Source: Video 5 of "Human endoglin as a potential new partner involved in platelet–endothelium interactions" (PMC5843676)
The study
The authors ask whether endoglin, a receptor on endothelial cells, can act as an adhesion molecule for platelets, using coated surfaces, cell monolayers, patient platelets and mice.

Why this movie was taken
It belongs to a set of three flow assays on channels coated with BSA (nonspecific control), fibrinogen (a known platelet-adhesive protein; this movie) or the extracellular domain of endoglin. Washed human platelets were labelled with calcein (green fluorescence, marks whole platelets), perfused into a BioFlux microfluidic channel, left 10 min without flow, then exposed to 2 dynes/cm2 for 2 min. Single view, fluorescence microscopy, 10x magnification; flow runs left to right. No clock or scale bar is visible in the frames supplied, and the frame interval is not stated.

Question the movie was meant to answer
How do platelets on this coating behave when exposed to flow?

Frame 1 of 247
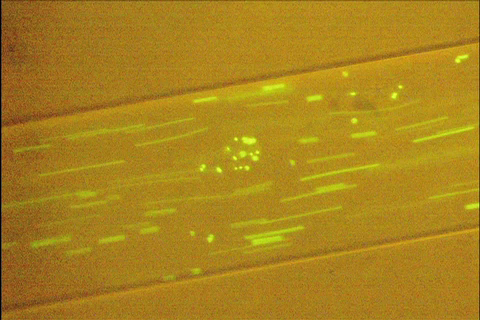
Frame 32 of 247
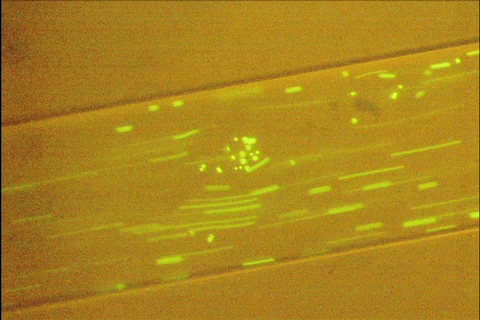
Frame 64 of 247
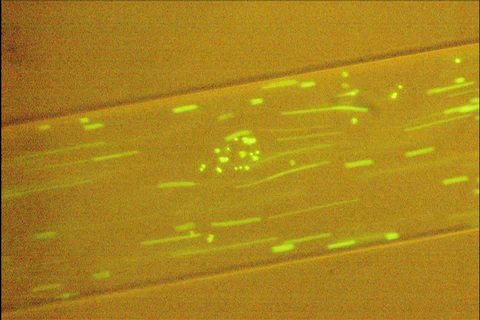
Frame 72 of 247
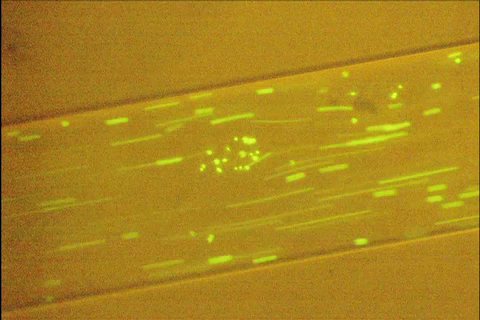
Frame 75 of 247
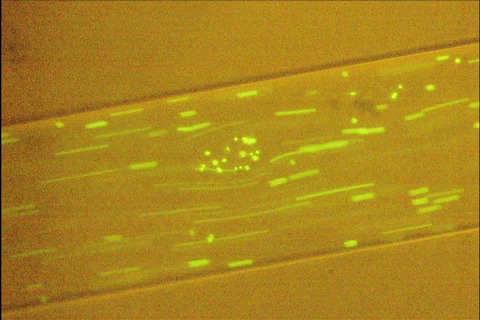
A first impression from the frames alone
The presumed fibrinogen channel holds no more platelets than the BSA control field. My earlier counts gave about 22 compact held bodies here, about 21 in the BSA movie and about 110 in the endoglin movie. Resting platelets are known to bind immobilised fibrinogen through αIIbβ3, so a fibrinogen channel should clearly beat BSA. More than half of the held bodies here sit in one cluster that may be on unlabelled material, so the coating itself may hold even fewer. A weak coating, an atypical field, low platelet supply or a file mix-up could each explain this (inference). It matters because this field cannot serve as a convincing positive control.

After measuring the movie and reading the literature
Fibrinogen clip is a poor positive control
In one field each, the clip said to show fibrinogen holds 22 separate bright bodies and the control clip 21, but 16 of the 22 sit at two places where the flow bends round something unseen, so this clip says little about how well fibrinogen holds platelets.

What these files cannot test comes first: whether the coating was present, what bends the flow, how many platelets settled before flow, and whether other fields agree. There is one field per coating.

Fibrinogen is the positive control because platelets bind it through αIIbβ3; earlier flow work found strong adhesion on it and none significant on BSA. As a count of bodies the first reader is right. With repeated frames removed, one detector found 22 held bodies here, 21 on BSA and 110 on endoglin, in channels of nearly equal area. Synthetic spots as faint as those on BSA were all recovered here, 600 of 600.

As a statement about platelets it is only partly right. The bodies here are larger and brighter; held fluorescence runs 1 : 3.7 : 8.8, or very roughly 17, 44 and 110 platelet equivalents. Focus and exposure differ, so the ratios are approximate. The paper scored fluorescence, not bodies, and number and amount can part ways. Still, this clip sits well below endoglin, while published averages put fibrinogen about twice as high.

Sixteen of 22 bodies, with 73% of the flux, lie in two zones covering 8% of the channel. A test without drawn zones agrees: 13 bodies within 40 pixels of one body, against at most 8 in 5000 random placements, and no excess clumping on BSA or endoglin. With held bodies masked, the six largest bends in streak direction anywhere in the channel surround these same two places. The flow is therefore seen to part there, and some passing platelets lodge there. That debris, gel, a bubble or an early platelet aggregate causes this is inference. One result counts against a simple solid block: moving bodies are as frequent inside the larger zone as around it (0.178 versus 0.163), though fewer inside the smaller one (0.081 versus 0.145). Streaks were too sparse to exclude obstructions in the other two clips.

Only 6 bodies are held elsewhere, fewer than BSA's 21, so a weak or patchy coating may contribute. Low supply during flow is unlikely at most thresholds, though the gap over endoglin vanishes at the lowest one.

The supplement names this file fibrinogen, and the printed panel shows a similar layout, a suggestive but imperfect match. Exchanged names in both cannot be excluded and have little support. Fig. 4 and Supplemental Fig. 1 hold no further fibrinogen flow data.

Protocols already warn that dust spoils coating and adhesion; what is left as new is one example. The clip is a poor positive control, and it does not show that fibrinogen fails.

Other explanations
1. Weak or patchy fibrinogen coating in this channel (about 25%; can coexist with the main explanation). For: 6 of 22 bodies lie outside the zones despite many passing platelets. Against: published means from three platelet preparations in triplicate are about 37 (fibrinogen), 17 (endoglin), 2 AU (BSA). No coating check is shown.
2. Endoglin and fibrinogen names exchanged in both figure and videos (about 7%, speculative). For: measured order BSA < Video 5 < Video 6 (1/3.7/8.8) resembles the published 1/7/14 with names exchanged. Against: Fig. 1B uses the same assignment and static Fig. 1A agrees that fibrinogen is strongest; one field each cannot decide.
3. File mix-up in the supplement only (about 3%). Against: the Fig. 1B fibrinogen panel has a similar layout; 12 of 22 movie bodies match within 4 px versus 6, 7 and 8 for mirrored/rotated nulls. Positions were hand-read, the best fit needs a 1.2-fold unequal stretch, and the dot below the second cluster does not match, so this is suggestive only.
4. Low platelet supply during flow: disfavoured; about 41 moving objects per frame versus 3.2 (BSA) and 1.7 (endoglin) at one fixed threshold. At the lowest threshold main and endoglin are equal (54.7 each), so only the comparison at higher thresholds favours main. Settled number before flow not visible.
5. Platelets truly failing to adhere to fibrinogen (about 5%): contradicted by prior work.

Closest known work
Nearest on the pitfall: PMC7854274 (opened), a straight-chip protocol for platelet adhesion to fibrinogen; warns that dust can affect the fibrinogen coating, obstruct the view and interfere with platelet adhesion, and that bubbles must be prevented. Left as new: only one worked example, in one published clip. 
PMC5843676 (source, opened): same experiment; averaged fluorescence in the opposite fibrinogen/endoglin order, with a similar clumped field printed. 
PMC1802753 (opened): whole blood on fibrinogen versus BSA; clear adhesion on fibrinogen, none significant on BSA, blocked by abciximab; summed fluorescence. Differs: whole blood, no static settling. 
PMC13365112 (opened): on collagen the number of thrombi falls as area and coverage rise, so count is not amount. Differs: whole blood, collagen. 
PMC7037340 (abstract only): assay variables change deposition on collagen.

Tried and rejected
Undercounting of faint single platelets: rejected by 600/600 spike-ins. Threshold choice: main count stable over 6-30. Repeated or blended frames: present, removed. Channel area: equal within about 1%. Clumping as a product of hand-drawn zones: rejected by the zone-free test, 13 versus null maximum 8. Impassable solid block at the first zone: not supported, occupancy 0.178 inside versus 0.163 around. Cross-correlation for flow direction was uninformative in Video 6. Literature searches found only general cautions about dust and bubbles.

